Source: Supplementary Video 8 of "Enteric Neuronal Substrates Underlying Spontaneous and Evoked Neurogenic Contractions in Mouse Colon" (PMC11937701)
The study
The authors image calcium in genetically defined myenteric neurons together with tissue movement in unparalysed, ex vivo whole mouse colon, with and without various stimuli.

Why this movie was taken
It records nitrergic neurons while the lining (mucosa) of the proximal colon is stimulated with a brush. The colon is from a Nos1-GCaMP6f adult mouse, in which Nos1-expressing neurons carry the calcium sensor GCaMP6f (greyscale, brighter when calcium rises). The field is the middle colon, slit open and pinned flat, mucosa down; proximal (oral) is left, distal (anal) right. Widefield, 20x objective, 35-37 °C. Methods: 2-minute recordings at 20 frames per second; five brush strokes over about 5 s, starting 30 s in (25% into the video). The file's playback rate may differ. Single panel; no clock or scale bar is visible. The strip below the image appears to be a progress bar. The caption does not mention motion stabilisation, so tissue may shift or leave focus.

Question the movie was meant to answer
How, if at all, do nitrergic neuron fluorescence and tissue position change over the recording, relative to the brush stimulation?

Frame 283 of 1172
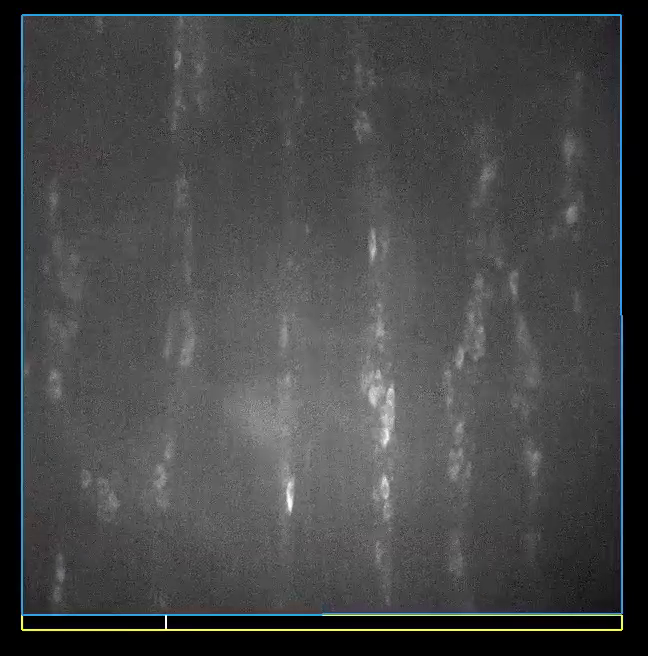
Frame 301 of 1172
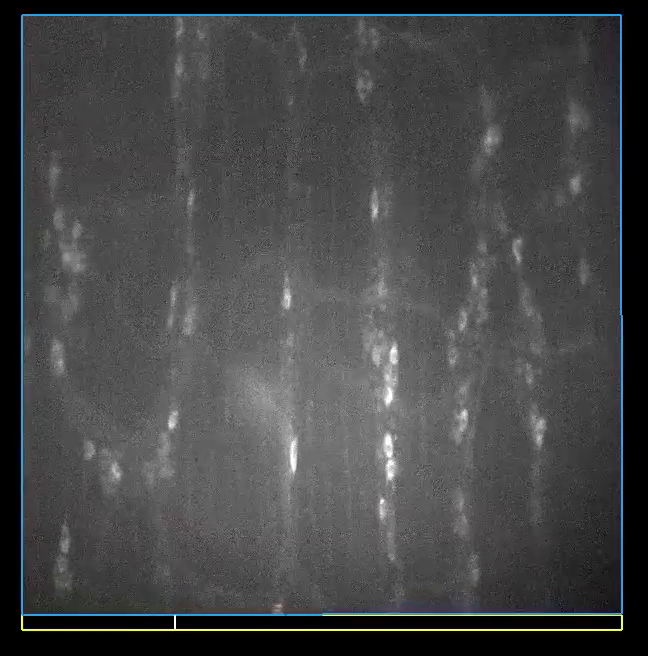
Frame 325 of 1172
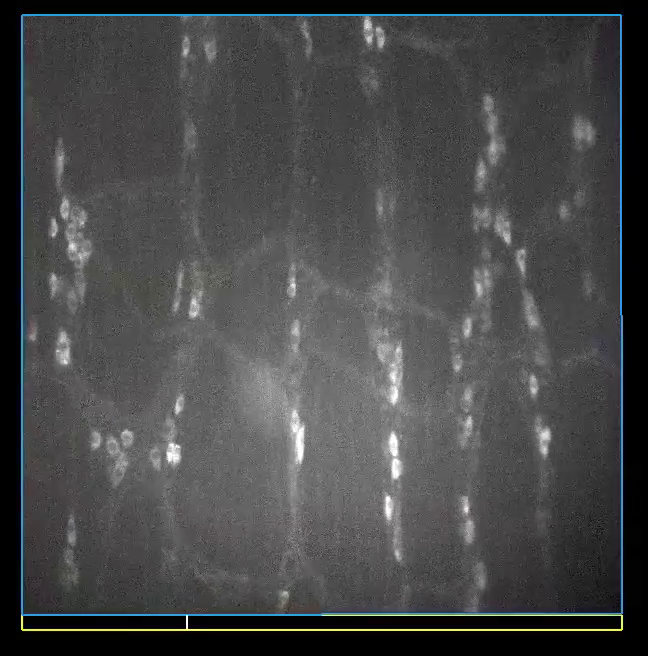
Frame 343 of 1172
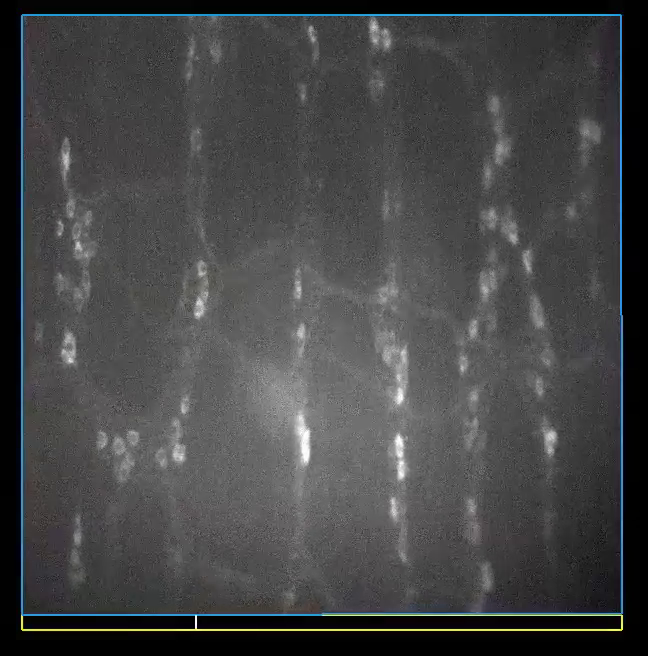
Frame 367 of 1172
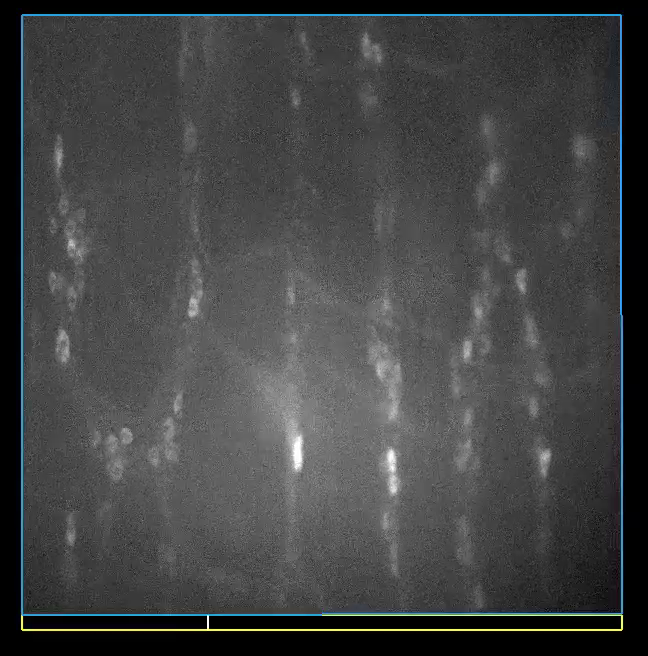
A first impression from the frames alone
Circumferential swings pause while the network-wide nitrergic response is raised, then return as it decays. Seen: somata in almost every row brighten from about frame 295, and rows hold nearly the same positions from 325 to 343. My tracked notes put tissue speed at a quarter, then a tenth, of the pre-brush level, with swings restarting at about 35.6 s as many somata lost half their rise. Neighbouring somata that did not respond argue against refocusing as the main cause. Established: nitric oxide restrains phasic colonic contractions. Inference: this may be a descending inhibitory reflex seen at both its neuronal and mechanical ends in unparalysed tissue. Quiet spells also occur during recoil, so chance overlap is possible.

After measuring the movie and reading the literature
Gut wall nearly stills as inhibitory neurons fire
In one recording, brushing the upstream lining of a mouse colon was followed by the near loss of one side-to-side swing of the wall while most labelled inhibitory neurons lit up, but one other brushed recording showed no clear pause and the cause was not tested.

Limits first: this is one near-missing swing in one nitrergic recording; the only other proximal-brush movie did not clearly repeat it, and no drug, sham or repeat trial is available. Cause is untested.

What is seen. The middle colon rocks vertically, that is circumferentially, about every 4.6 s; these are presumably the ICC-driven phasic contractions the paper describes. Six swings precede the brush, and the next, due near 33 s, is almost missing. From about 31.0 to 35.5 s the vertical range is 5.6 px, 0.16 of the pre-brush median against 0.44 for the quietest earlier window. Vertical speed falls to 0.34, then 0.15, of its earlier level and recovers by frames 349-375; total speed falls less (0.41, 0.32) because a distal drift continues. The first reader's fractions are therefore too strong.

The nitrergic response is widespread: 122 of 151 motion-corrected spots rise above 1.2-fold, though only 59 pass z=3. It starts at frames 297-301 and is mostly gone by 361-365. Some refocusing is mixed in. Calcium rises while the last swing is still falling, so no swing is arrested; one upstroke fails to appear.

What speaks against a specific link. In the cholinergic proximal-brush movie mmc4 there is no clear pause (0.70-0.77). In distal-brush mmc9, of the same cells, the wall falls to 0.51 and is equally still in pixels over 30.5-34 s (5.9 px), with a similar distal drift, without the shared nitrergic rise. In unbrushed mmc6 a large swing accompanies strong shared nitrergic peaks. Late in the main movie 30% of windows are as slow. Only distal-brush mmc5 (0.83) is a clean negative control. Shared nitrergic activity is therefore not sufficient for the pause, and comparable stillness occurs without it.

Brief descending inhibition remains the leading account (about 0.4), over a generic pre-contraction phase (0.3), irregular rhythm (0.25) and artefact (0.05). That nitrergic output, or nitric oxide, caused the pause is inference.

The source paper reports the synchronized response to proximal but not distal stroking, shows traces with an apparent movement track in Fig. 8D, finds larger myogenic contractions after L-NNA or nitrergic silencing, and proposes a pan-colonic relaxation lasting the stimulus. Nitrergic restraint of ICC is known in mouse proximal colon (PMC6416298), and descending relaxation in rabbit colon (PMC3997013). What remains is one measured missing cycle, a weak example of a known reflex. Repeated brush trials with L-NNA and P2Y1 block would settle it.

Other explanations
1. Pre-contraction phase, about 0.3: circumferential quiet with a distal drift as longitudinal muscle activates before any neurogenic contraction. FOR: +12 px distal drift during the pause; mmc9, same cells and no brush-locked nitrergic response, shows 5.9 px vertical range and +8 px drift over 30.5-34 s just before contracting; the paper describes an early rightward movement with longitudinal-muscle calcium. AGAINST: in the main movie a 27-px swing returns at frames 349-375 before the large displacement; mmc5 and mmc6 show no comparable quiet.
2. Chance or irregular rhythm, about 0.25: FOR: one event; 30% of late 4.5-s windows are as slow; mmc9 has a spontaneous quiet spell at 0.38 of its median before the brush. AGAINST: the six pre-brush swings are regular and no pre-brush window falls below 0.44, though these are few.
3. Mechanical effect of the brush, or tracking or focus artefact, about 0.05: FOR: refocusing is visible. AGAINST: tracking correlation stays at or above 0.82, and the rows visibly hold their positions.

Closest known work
Nearest: PMC11937701, the source (opened). Same movie and nitrergic response, and it proposes relaxation for the length of a proximal stimulus. Left as new: only the measured near-loss of one phasic cycle, in one recording.
PMC6416298 (opened, excerpts): nitrergic tone suppresses ICC calcium and phasic contractions in mouse proximal colon; differs in being tonic inhibition revealed by drugs, with no brush and no neuron imaging.
PMC4639702 (opened, excerpts): mouse colon with brush or elongation at either end, GCaMP3 imaging including nNOS neurons and movement traces; in the excerpts nNOS neurons are described in spontaneous motor complexes, with no brush-locked swing pause.
PMC3997013 (opened, excerpts): descending inhibitory reflex and active anal relaxation in rabbit colon, graded by bolus diameter; distension, another species, no neuron imaging.
PMC3561405 (search abstract only): descending inhibitory pathway in guinea-pig ileum.

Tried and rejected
A baseline anticorrelation between image contrast and vertical speed (r=-0.55 before the brush) was not used as support: motion blur lowers contrast, smoothing reaches the brush edge, it vanishes late (r=-0.05) and reverses in mmc6 (r=0.44, p=0.1). A whole-image spectral focus test could not separate calcium rise from refocusing. Checks failed or returned nothing. mmc9 after its contraction was not used because tracking breaks near frame 1000. Times in all movies assume 120 s per file; for mmc6 (933 frames) this is uncertain. mmc2 was not opened (movie limit).

